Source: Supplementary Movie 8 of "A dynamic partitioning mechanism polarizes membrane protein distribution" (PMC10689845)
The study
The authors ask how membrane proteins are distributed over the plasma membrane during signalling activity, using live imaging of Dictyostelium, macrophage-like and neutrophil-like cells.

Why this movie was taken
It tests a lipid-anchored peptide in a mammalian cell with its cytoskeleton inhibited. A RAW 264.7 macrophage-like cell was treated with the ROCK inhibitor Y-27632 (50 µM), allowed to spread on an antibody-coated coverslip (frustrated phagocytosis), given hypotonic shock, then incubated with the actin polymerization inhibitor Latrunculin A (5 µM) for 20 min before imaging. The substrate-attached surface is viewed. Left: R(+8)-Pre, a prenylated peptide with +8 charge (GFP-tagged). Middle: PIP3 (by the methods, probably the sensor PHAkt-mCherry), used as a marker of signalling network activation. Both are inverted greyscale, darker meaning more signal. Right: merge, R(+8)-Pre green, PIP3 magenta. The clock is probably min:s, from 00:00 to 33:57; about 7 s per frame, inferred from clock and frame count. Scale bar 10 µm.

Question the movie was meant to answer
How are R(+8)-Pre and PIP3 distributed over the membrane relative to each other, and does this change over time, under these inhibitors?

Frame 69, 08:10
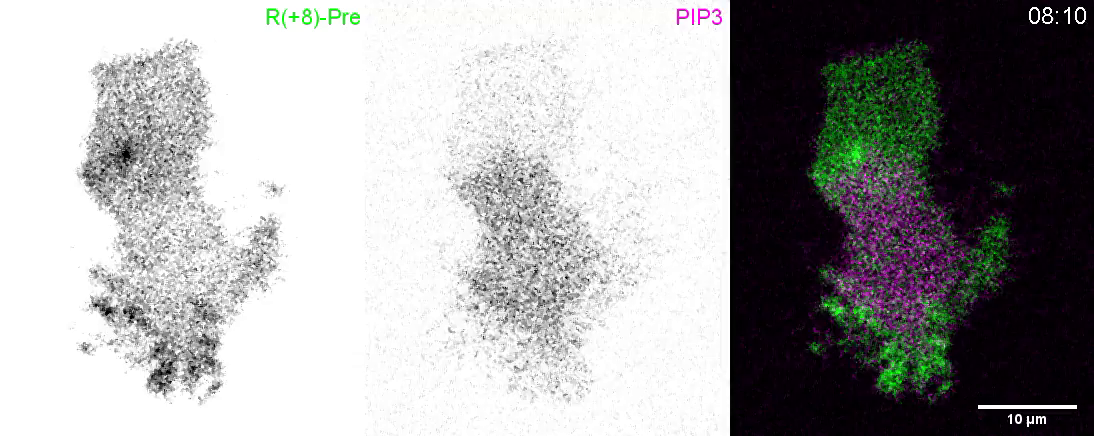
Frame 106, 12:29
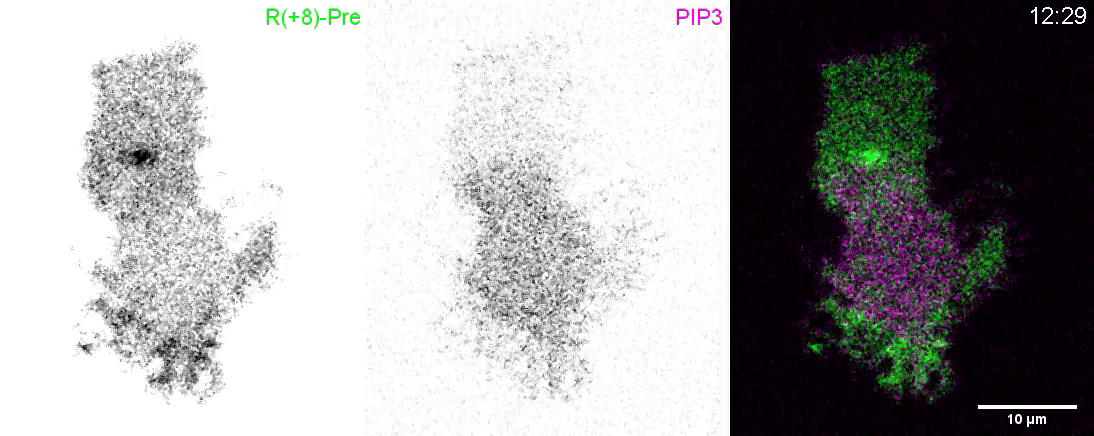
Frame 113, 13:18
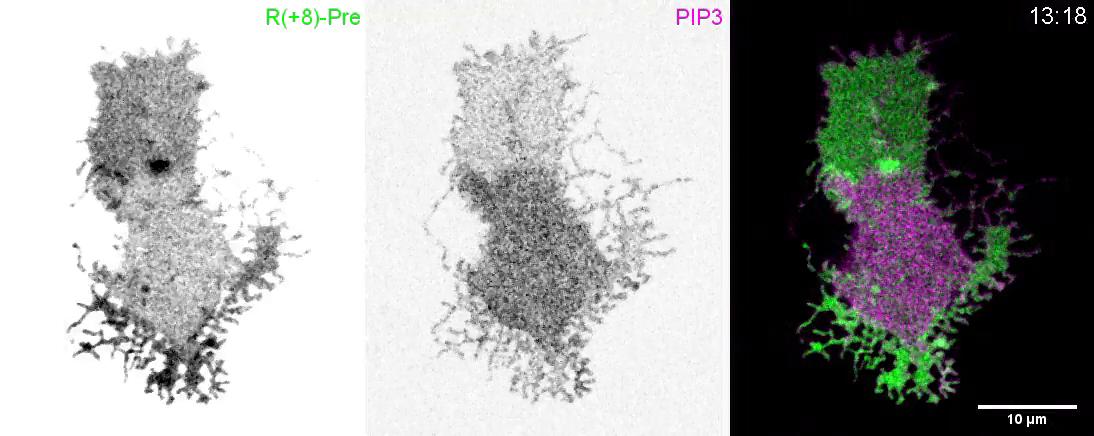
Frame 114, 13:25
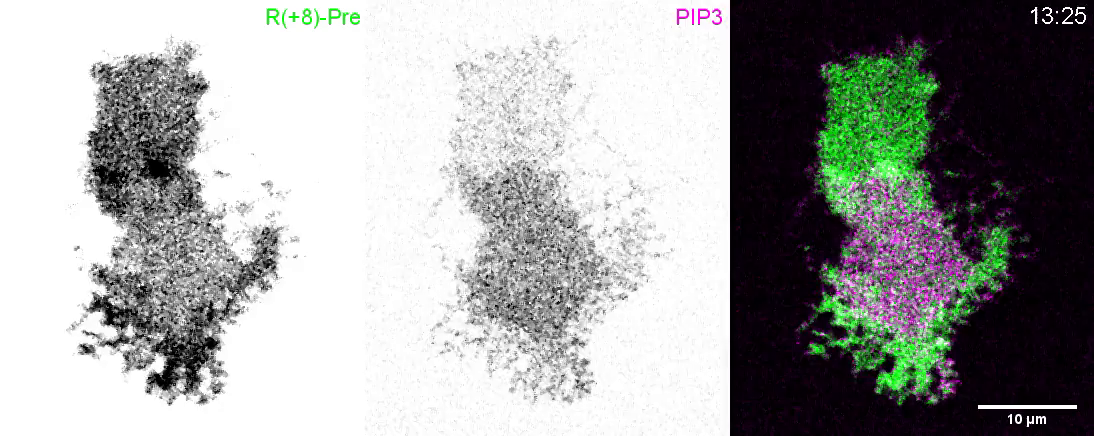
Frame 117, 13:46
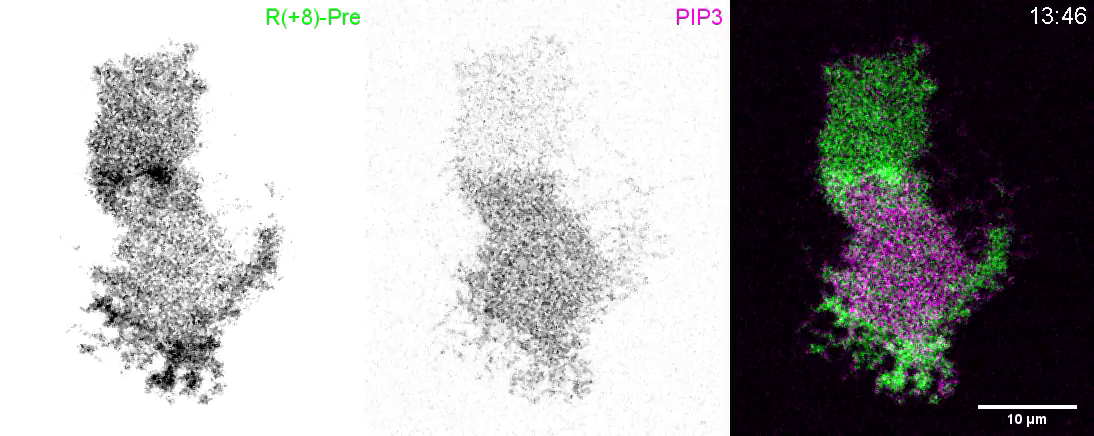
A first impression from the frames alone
The sensor edge and the peptide edge do not coincide: a band a few micrometres wide carries both probes. Seen: around 08:10-12:43 R(+8)-Pre stays fairly dense down to the constriction although the sensor has already risen several micrometres further up; in the merge this zone looks mixed. A mixed collar remains just behind the border at 17:30-26:08. Simple mutual exclusion predicts mirror-image edges. Inference: peptide may respond to another anionic lipid or charge whose boundary is offset from PIP3, peptide may invade before PIP3 is lost, or this collar may hold stacked membrane.

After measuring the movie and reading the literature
Overlap band shrinks when the image refocuses
In one drug-treated macrophage, a band about 5 micrometres wide carries both a lipid-anchored peptide and the PIP3 sensor, but across the neck of the cell it nearly disappears in the single two-frame refocus of the movie, so much of it may come from membrane above the cell's bottom surface, which was not tested directly.

In this one macrophage, with actin and ROCK inhibited, a PIP3-rich domain shrinks from an upper pad toward the cell body, and R(+8)-Pre should fill the membrane left behind. The first reader saw a band behind the PIP3 edge carrying both probes.

What cannot be tested comes first: there is no z-stack, TIRF view or neutral membrane dye, so the cause of the band is inferred.

The band is measurable. In frames 67-111 the peptide edge across the neck lies 4.1-6.2 µm further into the PIP3 domain than the sensor edge in 12 of 12 lane fits. Neck peptide is 1.6-1.8 times body level, like the pad, although PIP3 is already at body level. The panels are registered.

Those frames are the most blurred of the movie. At frames 112-113 the filopodia snap into view, and contrast is lost again at 114. From frame 111 to 113, 14 s, neck peptide falls from 1.63 to 1.05 times body while neck PIP3 is unchanged, and the offset shrinks to 1.4 and 0.7 µm in 2 of 2 lanes. This is 1 of 1 clear refocus events. Edge position and the offset-invariant fraction do not depend on linear display scaling. Blurring the sharp frame gives at most 1.15x, so the blurred frames probably sampled other membrane, such as a wall or fold at the constriction. A rise in neck peptide at the focus loss of frames 25-26 points the same way.

Several measurements go against this. Frames 16-22, still fairly sharp, already fit offsets of 5.1 and 2.9 µm. Fairly sharp late frames keep part of the excess, and one neck lane stays at 2.6-5.1 µm in frames 246-290. Two other falls at least as large come without refocus, and the correlation with sharpness vanishes after contrast normalisation. After frame 113 the excess lags the loss of sharpness. The flank bulge is double-labelled even in focus, and spots contribute to the later collar.

In Movie 7, one untreated cell, the edges differ by a median of 0.5 µm.

The paper reports complementarity. Supplementary Fig. 7c at 05:50 draws peptide persisting past the PIP3 rise and skips 05:50-19:22. That membrane topology can mimic domains is known (PMC6679585).

Verdict: a real image feature in one cell, partly confirmed; focal section is the likeliest main cause of the frame 67-111 neck band (about 0.6). A true lead of peptide over PIP3 loss is not excluded. Low interest.

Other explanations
1. Peptide really enters membrane before PIP3 falls, or follows another anionic lipid with an offset boundary. For: 2.9-6 µm neck offsets in frames 16-66 including fairly sharp ones, residual late excess, one late lane at 2.6-5.1 µm. Against: offset falls to 0.7-1.4 µm in the sharpest view and returns within a minute; untreated cell 0.5 µm. About 0.2.
2. Peptide-rich spots or vesicles in the neck: visible in frames 150-262, probably a large part of the later collar; for frames 67-111 about 0.08.
3. Changed display or acquisition settings at frames 112-113. For: f261-262 shows a jump of neck 1.19 to 1.74 and pad 1.26 to 1.64 with no sharpness change; f113 less noisy. Against: edge position and the offset-invariant fraction do not depend on linear gain or offset, and both collapse. About 0.08.
4. Lateral blur or noise alone: blur control at most 1.15x. About 0.03.
5. Channel misregistration or time lag: registration measured. About 0.01.

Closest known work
PMC6679585 (passages opened), nearest: in C. elegans zygotes, filopodia make membrane probes look locally enriched, and the authors warn that folds and ruffles do the same. Same: extra membrane in the optical section can mimic a domain. Differs: organism and structure; they used z-stacks and several probes. Left as new: only that one charge-peptide/PIP3 overlap in one macrophage shrank on one refocus.
PMC6203803 (passages opened): PTEN and PIP3 mutually exclusive, also with Latrunculin A, without lingering at the boundary. Same: exclusivity without actin. Differs: PTEN shuttles; Dictyostelium.
PMC10689845 (source, opened): complementarity in this cell.
PMC12111861 (passages opened): review of macrophage frustrated-phagocytosis waves; no such band in the passages seen.
PMC12380181 (not opened, listing only).

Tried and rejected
Per-frame sharpness correlation: negative overall, but not significant in frames 26-66 or 67-112 and lost over 67-232 after dividing by pad/body contrast, so not used as main evidence. Plateau-normalised profiles were unstable with small contrast or spots; replaced by spot-masked sigmoid fits, whose bootstrap treats pixels and frames as independent and so may be too tight. Blur simulation rejected in-plane blur. Flank sigmoid rejected as a domain edge (it finds the cell outline). The idea that focus explains the whole movie was dropped because early and late fairly sharp frames keep some offset. A systematic test of every focus step with the offset-invariant measure was not run (call budget). Searches for an offset PIP3/charge boundary in macrophages gave nothing directly matching.

